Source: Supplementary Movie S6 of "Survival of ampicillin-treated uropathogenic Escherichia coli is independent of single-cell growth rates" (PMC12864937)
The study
The authors grow a clinical isolate of uropathogenic E. coli, strain CFT073, in microfluidic devices, film single cells before, during and after ampicillin, and ask how growth rate before the drug relates to each cell's fate. Growth is varied by changing the medium.

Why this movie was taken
It is an example from the M9 minimal medium (glucose) condition, without the glucose analog used elsewhere to slow growth. Cells carry a plasmid expressing YFP (green), merged with phase contrast (grey); the authors score lysis as loss of YFP fluorescence. The large outer circle is the SU-8 microchamber patterned on the coverslip; the small inner circle is an SU-8 pillar supporting the overlying membrane. Medium flows constantly; 50 µg/ml ampicillin is in the flow from 03:20 to 08:20 (labelled "AMP"), then washed out. White arrows mark cells the authors want followed. One frame every 5 min; printed clock in h:min, 00:00 to 16:35. Scale bar 5 µm.

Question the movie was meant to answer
How do individual cells, including the arrowed ones, behave before, during and after ampicillin exposure in M9?

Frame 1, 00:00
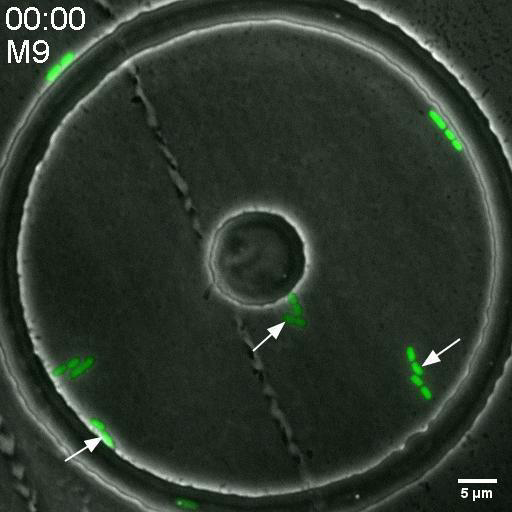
Each cell here is a uropathogenic E. coli rod. Its shape and its resistance to turgor depend on the peptidoglycan wall, a mesh that hydrolases must open and penicillin-binding proteins must extend as the cell elongates and builds septa. Ampicillin acylates those penicillin-binding proteins, so in other work the damage it does scales with how actively a cell is building wall. Fast growers tend to lyse quickly, while slow or dormant cells may outlast the drug. Glucose minimal medium makes cells synthesise their own amino acids and nucleotides, so growth should be moderate. Cytoplasmic YFP reports envelope integrity, because a ruptured cell spills it.

No drug is present yet, and all the fluorescent cells look intact. They are short rods, roughly 2–3 µm long, with no filaments, bulges or ghosts. They sit in small groups of about two to four, many end to end. Three groups are arrowed: a chain of four near the right-hand edge, a dim group by the pillar, and a bright pair against the lower-left wall. The arrangement suggests sisters from recent divisions, although one frame cannot show growth. YFP differs more between groups than within them, with the pillar group and one left-hand group dimmer, probably reflecting inherited differences in plasmid copy number or expression. The next hours before ampicillin should reveal each lineage's growth rate, the baseline against which its fate will be compared.

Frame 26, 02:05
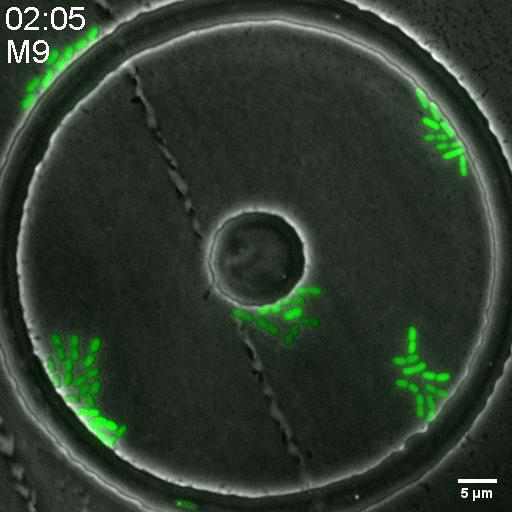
All the cell groups inside the chamber are growing and dividing. The formerly arrowed chain of four near the edge now numbers about 14, and the dim group at the opposite wall has gone from four to about 16. That is nearly two generations in 125 minutes, or roughly 60–70 minutes per doubling, confirming moderate growth in M9. The arrowed pillar group and the arrowed bright pair at the lower-left wall have multiplied too, so every marked lineage was growing before the drug. Rods elongate, pinch and separate while staying short, so wall extension and septation are probably in balance, and most cells should be using the penicillin-binding proteins ampicillin will target. As daughters lengthen they push and pivot off each other, breaking the chains into fans, and the bright wall lineage now touches its dim neighbour.

YFP still largely marks lineage, but the pillar group now mixes bright and dim cells, suggesting uneven plasmid inheritance or expression. The exception is a lone cell outside the chamber, which neither elongates nor divides and has a bright spot near one end. It may be dormant, damaged or physically trapped, and retained YFP alone does not prove viability.

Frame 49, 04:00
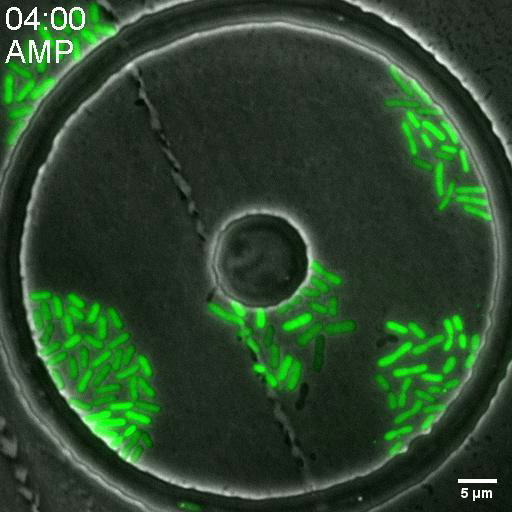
Ampicillin is now uncoupling growth from division, and the first cells appear to be failing. Until the drug arrived at 03:20, every chamber lineage kept multiplying as short rods. In the following 40 minutes the cells kept elongating, many reaching about 4–5 µm, with few obvious new divisions. Septal synthesis is probably blocked (PBP3 is a known ampicillin target) while side-wall growth continues, so each cell carries on growing with a wall it can no longer properly repair.

Non-fluorescent, dark bodies have appeared at the free edges of the pillar and lower-right colonies, probably ghosts of cells whose walls gave way to turgor and spilled YFP. A long, dim rod in the pillar group was already dim at 03:40, so low expression or slow leakage could explain it. Most cells remain bright, so lysis is only beginning and is asynchronous. The lone cell outside the chamber is unchanged, as expected of a non-growing cell that makes little new wall.

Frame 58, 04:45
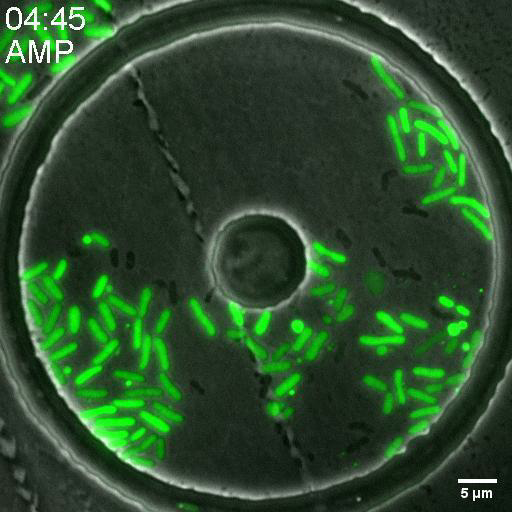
Ampicillin has moved from blocking division to killing by wall failure, and every colony in the chamber is now losing cells. Survivors keep elongating, some to about 5–6 µm, so growth continues while wall repair falls behind. In the large left-hand colony, rods that still held YFP at 04:15 were dark by 04:20, so a breach can empty a cell within one 5-minute interval. Many ghosts stay rod-shaped, suggesting that a local tear releases the cytoplasm while most of the sacculus persists. This supports the earlier reading of the dark bodies as lysed cells.

From about 04:25, and more widely by 04:40–04:45, other cells carry round, YFP-filled blebs, probably membrane pushed by turgor through gaps in the wall. The bright spheres by the pillar and in the lower-right group may be more advanced forms. Some dim rods there suggest slower leakage.

Neighbours fail at different times, roughly an hour or more into the drug, which is about one generation. The colonies loosen as ghosts drift away. The isolated cell outside keeps its shape but has lost about a fifth of its YFP signal since the start, probably through bleaching or slow loss without new synthesis.

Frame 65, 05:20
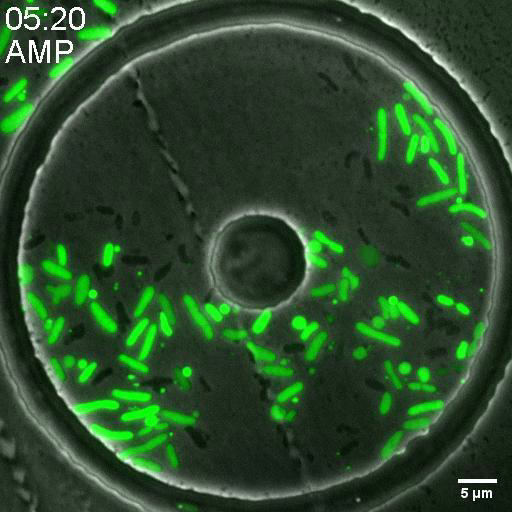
Wall failure is spreading through every colony, but cells are failing by different routes. The large left-hand colony has lost roughly a third of its bright rods. One dim rod there turned into a ghost between 04:45 and 04:50. Another bulged from its side by 05:10, then pushed out a bright body while the parent rod dimmed, as if cytoplasm were squeezing through a hole in the sacculus. Some cells swell in girth before going dark, suggesting weakening over much of the side wall. In the upper-right colony, the topmost cell was intact at 05:00, had bulged by 05:05 and was gone by 05:15, while most of its neighbours remain as rods up to about 6–7 µm.

A bleb is not immediate lysis, but it gives no fixed reprieve. The blebbed rod that had drifted free above the left colony was a ghost by 04:55, only about 15 minutes after its bleb was seen. A brighter rod just below it, blebbed since 04:45, and a sphere beneath the pillar have kept YFP for 35 minutes, so their membranes are probably still sealed despite severe wall damage. Loss of YFP therefore marks the final rupture.

Two short bright cells near the right wall barely changed, and could be slow-growing or already arrested.

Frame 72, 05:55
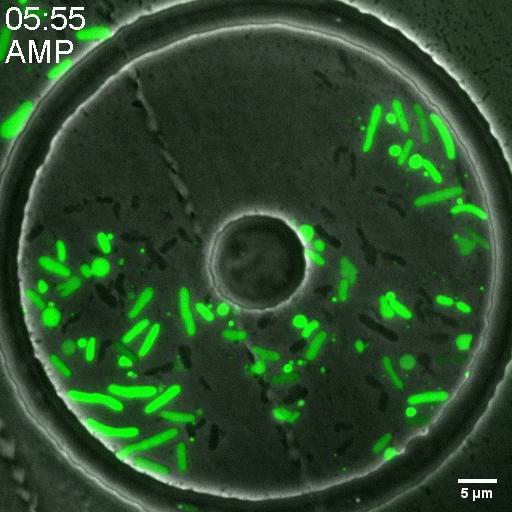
Ampicillin is still bursting cells one at a time, but the envelopes fail in steps. Bright rods thinned further in every chamber colony, and the material that leaves the wall often outlives the rod. In the left colony, a swollen, blebbed rod rounded into a large YFP-filled sphere between 05:25 and 05:30 and stayed sealed through 05:55, probably membrane-bound cytoplasm outside a failed sacculus. A nearby rod dimmed by 05:45 as a bright body emerged beside it, and upper-right rods now carry similar spheres.

These escapes are usually temporary. The bleb on an already dim rod lost its YFP between 05:40 and 05:45, and the faint sphere right of the pillar vanished by 05:55.

Several rods along the lower-left wall lengthened by about a quarter, to roughly 7 µm, without bulging. That is slower than pre-drug doubling, but shows that continued growth does not guarantee early lysis. Two rods nearer the pillar and the short pair by the right wall barely lengthened yet remain intact, so growth arrest and rupture are separate.

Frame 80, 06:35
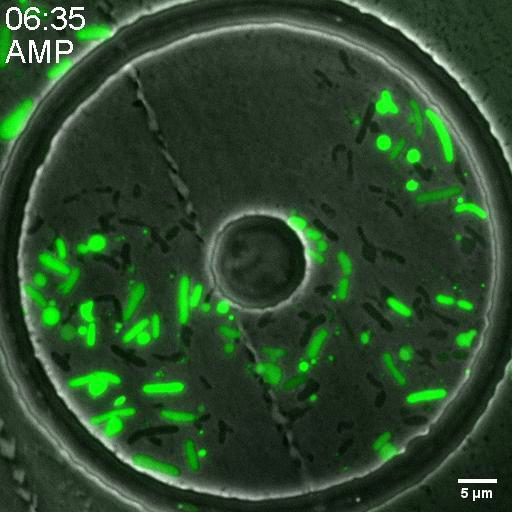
Ampicillin is now overtaking the long rods along the lower-left wall, so their continued elongation only delayed failure. One pushed out a large YFP-filled body by 06:10. The body had apparently detached by 06:30, and the dim rod it left was a ghost by 06:35. A second bulged at 06:15 and was empty by 06:30, while a third ballooned at mid-length only between 06:30 and 06:35. Others are slower: the rod against the wall has carried blebs since about 06:00 and still holds YFP. Its bright YFP marks it as a descendant of the pair arrowed at that wall.

That rod, and one of the pair nearer the pillar, became shorter and thinner as their bulges filled. Cytoplasm is probably moving through a wall gap into membrane-bound blebs, while the stretched wall recoils as turgor falls. In the upper-right colony, a long rod lost its YFP abruptly between 06:15 and 06:20.

The short pair by the right wall, a straight rod beside the pillar and a few others remain unbulged, though not yet demonstrably alive.

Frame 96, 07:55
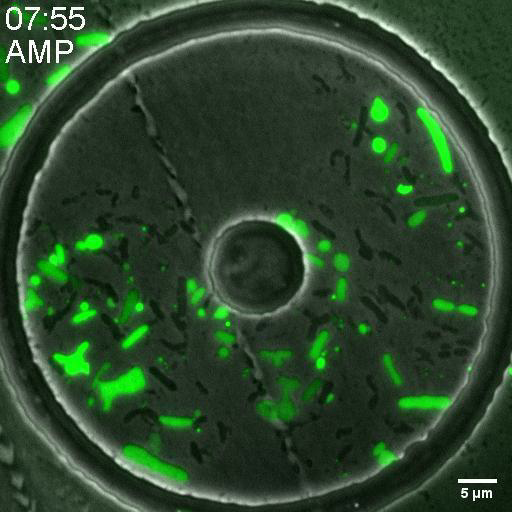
After more than four hours in ampicillin, killing has slowed, and some remaining cells are still growing. The straight rod beside the pillar went from intact to ghost by 06:50 with no bulge seen beforehand, and a bright lower-left rod did the same between 07:40 and 07:45. An unbulged shape therefore guarantees nothing. Another left-hand rod instead faded over the whole interval, with a bright bleb beside it, suggesting slow leakage.

The two bulged cells along the lower-left wall have not burst. Their bodies spread into a star and a broad angular mass, roughly 6 µm long in the larger, while YFP stayed bright. Fluid entry alone should dilute YFP, so continued synthesis in a wall-deficient, L-form-like state is plausible, though flattening could also enlarge them.

The rod against the lower wall thickened and lengthened from about 6 to 9 µm, and rods at the upper and lower right also elongated. The short pair by the right wall went from about 5 to 6 µm end to end without dividing. It is therefore growing slowly under the drug rather than fully arrested.

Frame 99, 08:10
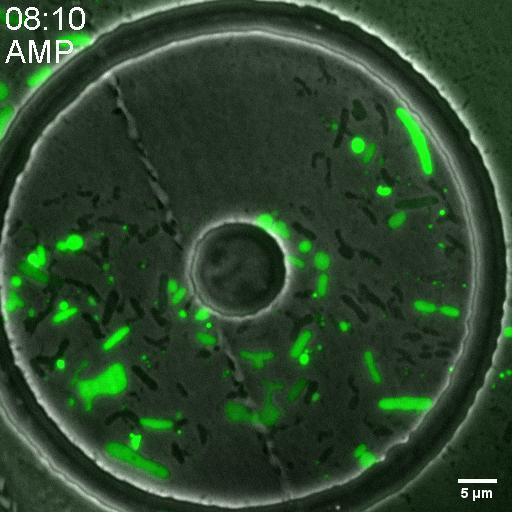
Ampicillin-damaged cells that had outlasted the main wave of lysis are now losing their membranes, and the failure is abrupt. The star-shaped cell near the lower-left wall kept its YFP through 08:05, then emptied by 08:10, leaving dark remnants and one small bright vesicle. Spreading with bright YFP was therefore not lasting survival: without a continuous wall, the membrane probably stretched until it tore, and a fragment resealed. The slowly fading rod above it also became a ghost in that step, and its attached bleb vanished. The topmost rounded body at upper right had already emptied between 08:00 and 08:05.

Its angular neighbour remains filled, so similar deformation does not set a common time of rupture. The dim body below the pillar continues to spread into separate lobes. The long rod on the lower wall, after hours of growth, has begun to fail: it dimmed as a bright body appeared beside it at 08:00, so cytoplasm has probably leaked into a sealed bleb.

The long right-hand rods and the short pair stay intact, with no clear growth in 15 minutes.

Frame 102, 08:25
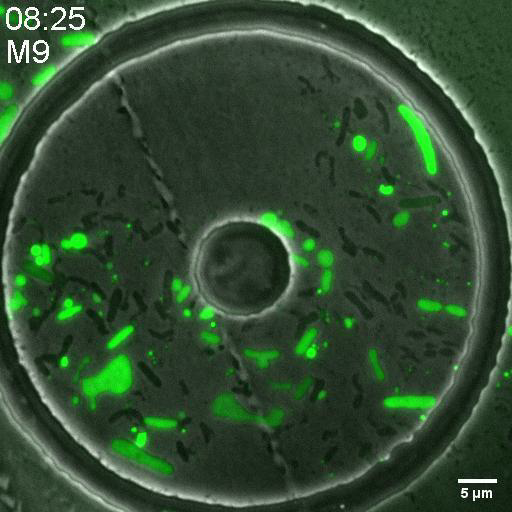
The surviving cells have just been released from ampicillin, but washout has not yet reversed their damage. The drug left the flow after 08:20, and one drug-free frame is too soon to see recovery. Ampicillin binds penicillin-binding proteins covalently, so cells probably need to make new enzyme and rebuild the wall before they can divide normally.

Membranes kept failing up to the switch. The bulged body on the lower-right wall held YFP at 08:15 but had lost it by 08:20. Below the pillar, the dim lobed body redistributed its contents: its left lobe enlarged while the right lobe shrank and the upper arm pulled away, suggesting cytoplasm flowing through a connected, wall-poor membrane. The angular mass at lower left is still sealed and bright, with only slight change in outline.

The long right-hand rods and several unbulged left-hand rods retain YFP without clear elongation or division. The short pair has not divided either, but it has crept from about 4.8 µm at 05:20 to roughly 6.5 µm now, several times slower than before the drug. All are candidates for persistence, but only regrowth would show viability.

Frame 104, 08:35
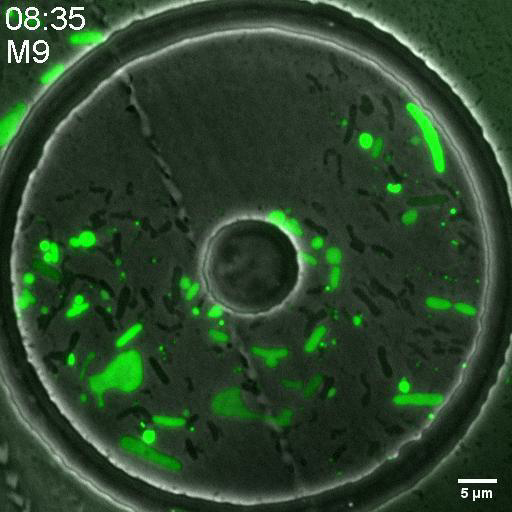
Removing ampicillin has not stopped cells from failing, as expected if the drug's covalent block of the penicillin-binding proteins outlasts the drug while wall hydrolases keep cutting. The long rod on the lower-right wall, a persistence candidate in the last note, has pushed out a YFP-filled bleb about 1.5 µm across. The rod itself became slightly thinner, so cytoplasm is probably escaping through a new wall gap while the membrane stays sealed. The dim rod just above it had no bleb at 08:25 and is now a ghost. Focus was lost at 08:30, so both events are timed only to within ten minutes.

Blebs and rods also fail separately: a rod below the pillar lost its attached bright bleb but kept its own YFP, so the bleb may have burst or detached while the rod resealed. The angular mass remains bright and sealed.

The curved upper-right rod is still filled, but a faint YFP-containing body about 1 µm across has appeared beside its inner flank, absent at 08:25, so its wall has probably opened too. The short pair remains intact and shows no convincing regrowth yet.

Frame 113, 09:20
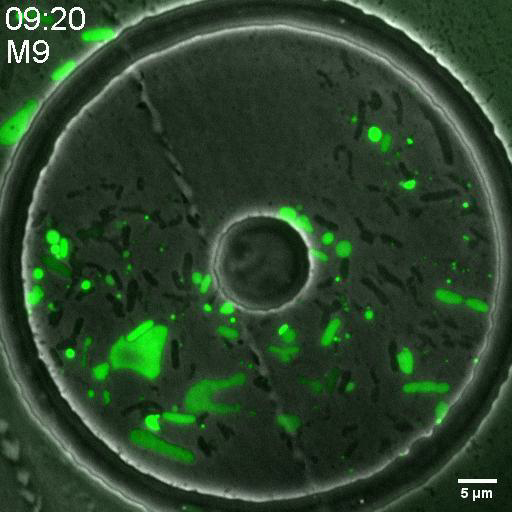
Cells damaged by ampicillin are still dying an hour after washout, while membrane-bound forms keep expanding. The curved upper-right rod failed in steps. Two bright spheres lay beside it at 08:40–08:45, the larger was gone by 08:50, and the rod itself dimmed by 08:55 and was a rod-shaped ghost by 09:00. A blebbed rod on the left emptied by 08:40 and one beside the pillar after 09:10, yet each left a bright sphere, so a sealed vesicle can again outlast its rod.

The angular mass has spread around the neighbouring unbulged rod, stayed bright and enlarged. Its tail fragmented by 08:50, and its left lobe narrowed to a neck and had apparently separated by 09:20. In wall-less L-forms, excess membrane can drive such scission without the normal septum; that is possible here, though passive tearing and resealing would look similar. The dim body below the pillar parted from its right lobe by about 08:40, then extended two arms.

On the lower right, the long rod thinned as its bleb grew to about 3 µm, and another body swelled at the wall after 08:50. The short pair remains intact, with at most slight lengthening and no division.

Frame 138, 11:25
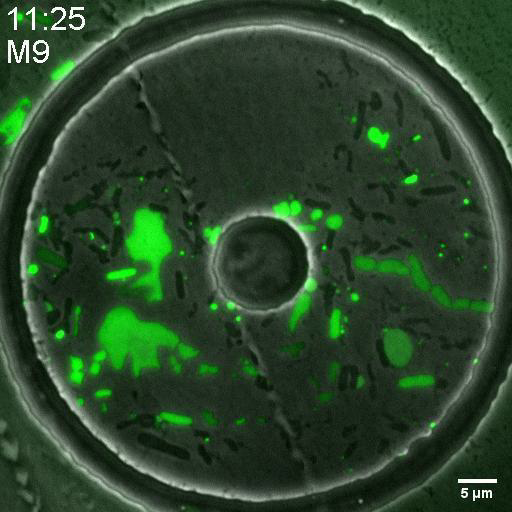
The short pair by the right wall has survived ampicillin and resumed wall-based growth. It went from about 7 µm of cell at 09:20 to a constricted chain of about six segments, roughly 20 µm in all. Extension was slow until about 09:30, then steady, averaging about 80 minutes per doubling, close to the pre-drug rate. New constrictions suggest septal synthesis is back, and YFP concentration has dimmed as growth dilutes it. The pair is viable, with persister-like survival by cells that were growing before the drug.

The dim lobed body is also biosynthetically active: between 10:25 and 10:55 its area and total YFP both rose by about a third, which flattening alone would not explain. Its arms broke into fragments, and the lobe shed by its angular neighbour became several pieces, consistent with L-form-like scission or passive tearing. The angular body poured past the adjacent rod into a new lobe, leaving a neck; it enlarged until about 10:10 and then stopped.

That rod kept YFP at about 4 µm without growing, so retention alone is not recovery. The long rod on the lower-left wall emptied by 09:40. The lower-right bleb swelled to over 5 µm, abruptly between 10:10 and 10:20, with no gain in total YFP, so fluid entry rather than growth explains it. Its parent rod pinched off a short end piece, which emptied by about 11:10.

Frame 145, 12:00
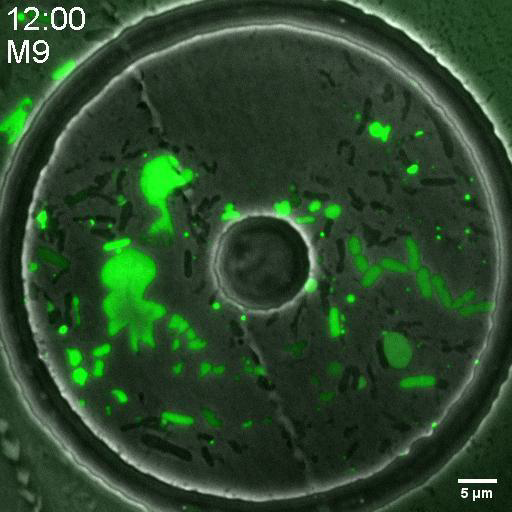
The surviving pair's descendants are now completing division, so wall growth and cell separation are working together again. By 12:00 the constricted chain has become about nine short rods, roughly 3 µm each. Total cell length has risen from about 20 to 27 µm, consistent with the earlier 80-minute doubling. Daughters pivot at their poles and fold into a zigzag as they lengthen.

The two large wall-deficient bodies follow another path. Both pushed rounded lobes several micrometres in the same direction and left narrow tails, and the upper one put out a side lobe around debris. The neighbouring rod and ghosts shifted the same way, so flow probably helps pull these soft membranes along. The lower body's side arm pinched into pieces around 11:40, adding scission without showing that the fragments can grow.

Delayed death continues: a spindle-shaped body beside the pillar lost its YFP between 11:35 and 11:40, over three hours after washout. Several intact bright rods still show no elongation.

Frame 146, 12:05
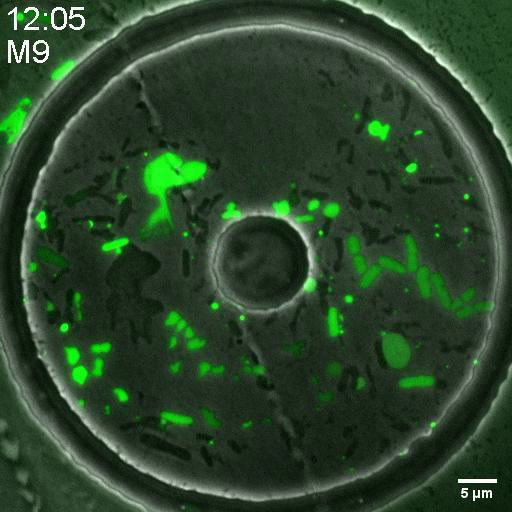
The lower of the two large wall-deficient bodies has ruptured and emptied, about 3 h 45 min after washout. At 12:00 it was roughly 13 µm long and evenly bright; by 12:05 only a dark remnant of its lobe and arms is left. Losing YFP from every connected lobe within one 5-minute step indicates a single continuous cytoplasm, so one tear was probably enough to drain it. Hours of expansion, probably with continued synthesis, therefore did not amount to recovery: without a load-bearing wall, turgor, membrane stretch and perhaps flow probably decided its end.

The pieces its side arm had shed stayed bright, so they were already sealed compartments, which supports true scission over thin hidden connections. The rod touching it also kept its YFP.

The upper body remains sealed. Its side lobe advanced about 1.5–2 µm past the debris while the neck to its tail thinned, suggesting cytoplasm is shifting into the lobe. The walled descendants of the surviving pair barely changed.

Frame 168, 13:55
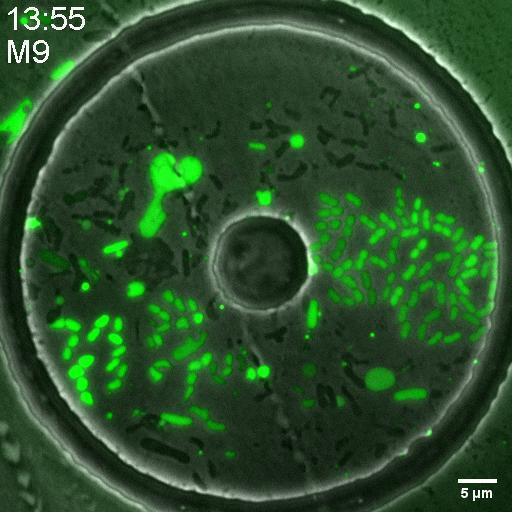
Two ampicillin survivor populations are now expanding. The walled pair's descendants multiplied from about ten to roughly 80–90 rods, filling the space from chamber wall to pillar. Because the rods also became shorter (about 3 to 2 µm) and visibly slimmer, number rose faster than biomass: these cells are probably dividing off excess size as division and width control normalise.

The fragments at lower left also proliferate. The pieces shed by the lobed body, and the cluster nearer the wall that grew from the angular mass's shed lobe, each increased about threefold, with irregular blobs giving way to more uniform ovals and short rods. Some of the shed fragments were therefore viable. Regained shape suggests L-form-like cells rebuilding wall, though hidden walled cells among them cannot be excluded. In another E. coli strain, pieces left behind by L-form-like ampicillin survivors in M9 likewise gave rise to rods (PMC12074638).

The remaining angular body is still sealed but has rounded into lobes with a club-like tail, without clear enlargement. A bright upper-right body lost its signal between 12:35 and 12:55, and several bright isolated rods still do not grow. The lone cell outside the chamber, fading steadily from the start, is now almost without YFP.

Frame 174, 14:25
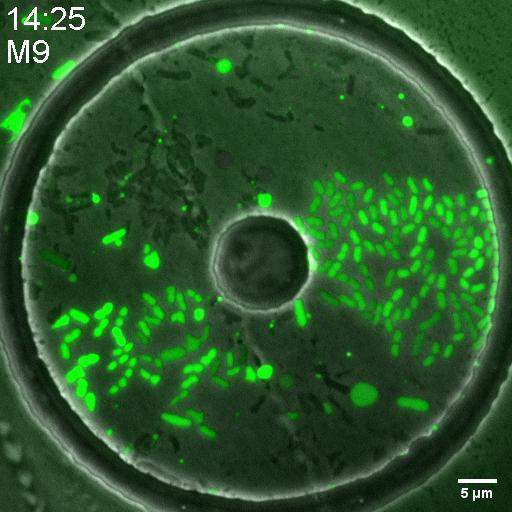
The last large wall-deficient body has lost its YFP, while smaller, regularly dividing cells keep multiplying. The lobed body was intact at 13:55. Its signal was already gone at 14:00, although focus was poor, and by 14:05 only dark remnants lay among the debris. Draining of every lobe fits rupture of one connected cytoplasm, as in its neighbour. Nearby ghosts and a free sphere shifted at the same time, so a flow disturbance may have torn it. Long retention of YFP was again not recovery.

The walled pair's descendants rose from about 80–90 to roughly 120 rods, consistent with the earlier 80-minute doubling. At lower left, the proliferating fragments lengthened and split into short rods and ovals, filling the gap between their clusters. A wide, dim cell among them lengthened from about 5 to 7 µm and developed a waist, perhaps restored division or continuing irregular scission.

Several bright isolated rods still do not elongate.

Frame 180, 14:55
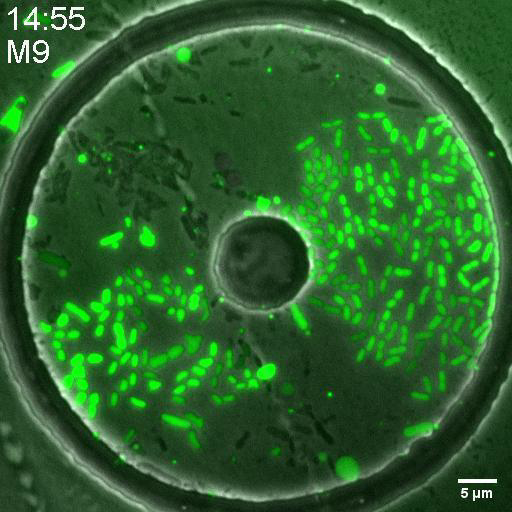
Both survivor populations are now in sustained growth, and their combined elongation is spreading them through the space the dead cells left. The walled pair's descendants rose from about 120 to very roughly 160–180 rods, broadly consistent with the earlier 80-minute doubling. Confined between pillar and chamber wall, they expand along the open arc on both sides. One front advanced about 7–8 µm, further than any single rod could lengthen, because growth from many cells behind it adds up. Ghosts and free spheres moved away from the colony on both sides, suggesting displaced medium carries them, though flow may contribute.

At lower left, the recovering fragments rose from about 65 to 90 short rods and ovals. The wide, waisted cell now looks like adjoining bodies, favouring completed division, although a neighbouring irregular mass shows that shape recovery is incomplete.

The bright rods beside the pillar and at lower right kept YFP without measurable elongation, over six hours after washout, so their viability remains unproven.

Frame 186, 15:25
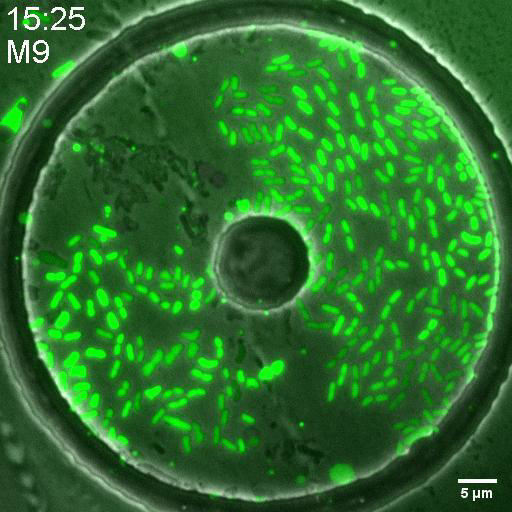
The walled pair's descendants are still growing and dividing, to very roughly 220–250 short rods, broadly in line with the 80-minute doubling. Their upper front advanced about 9–10 µm and met the chamber wall by about 15:20, while the lower front gained only about 5 µm. Behind the upper front the rods are loosely spaced, so medium displacement or flow probably carries them as well as pushing by neighbours. Ghosts and a free sphere ahead of the front were displaced or swept from view.

At lower left, the recovering population rose to about 110–120 and spread upward as rods look more uniform, consistent with continuing wall repair. The large bright body at its inner edge lengthened by about a third and gained a waist, suggesting growth.

Two other cells were lost. The non-growing rod beside the pillar disappeared by 15:00, so nearly seven hours of retained YFP was not recovery. A bright body on the left went by 15:05; it was apparently a fragment that had enlarged near the wall and drifted upward, so growth of a fragment did not guarantee its survival either. Late lysis is likely, though detachment is possible in both cases.

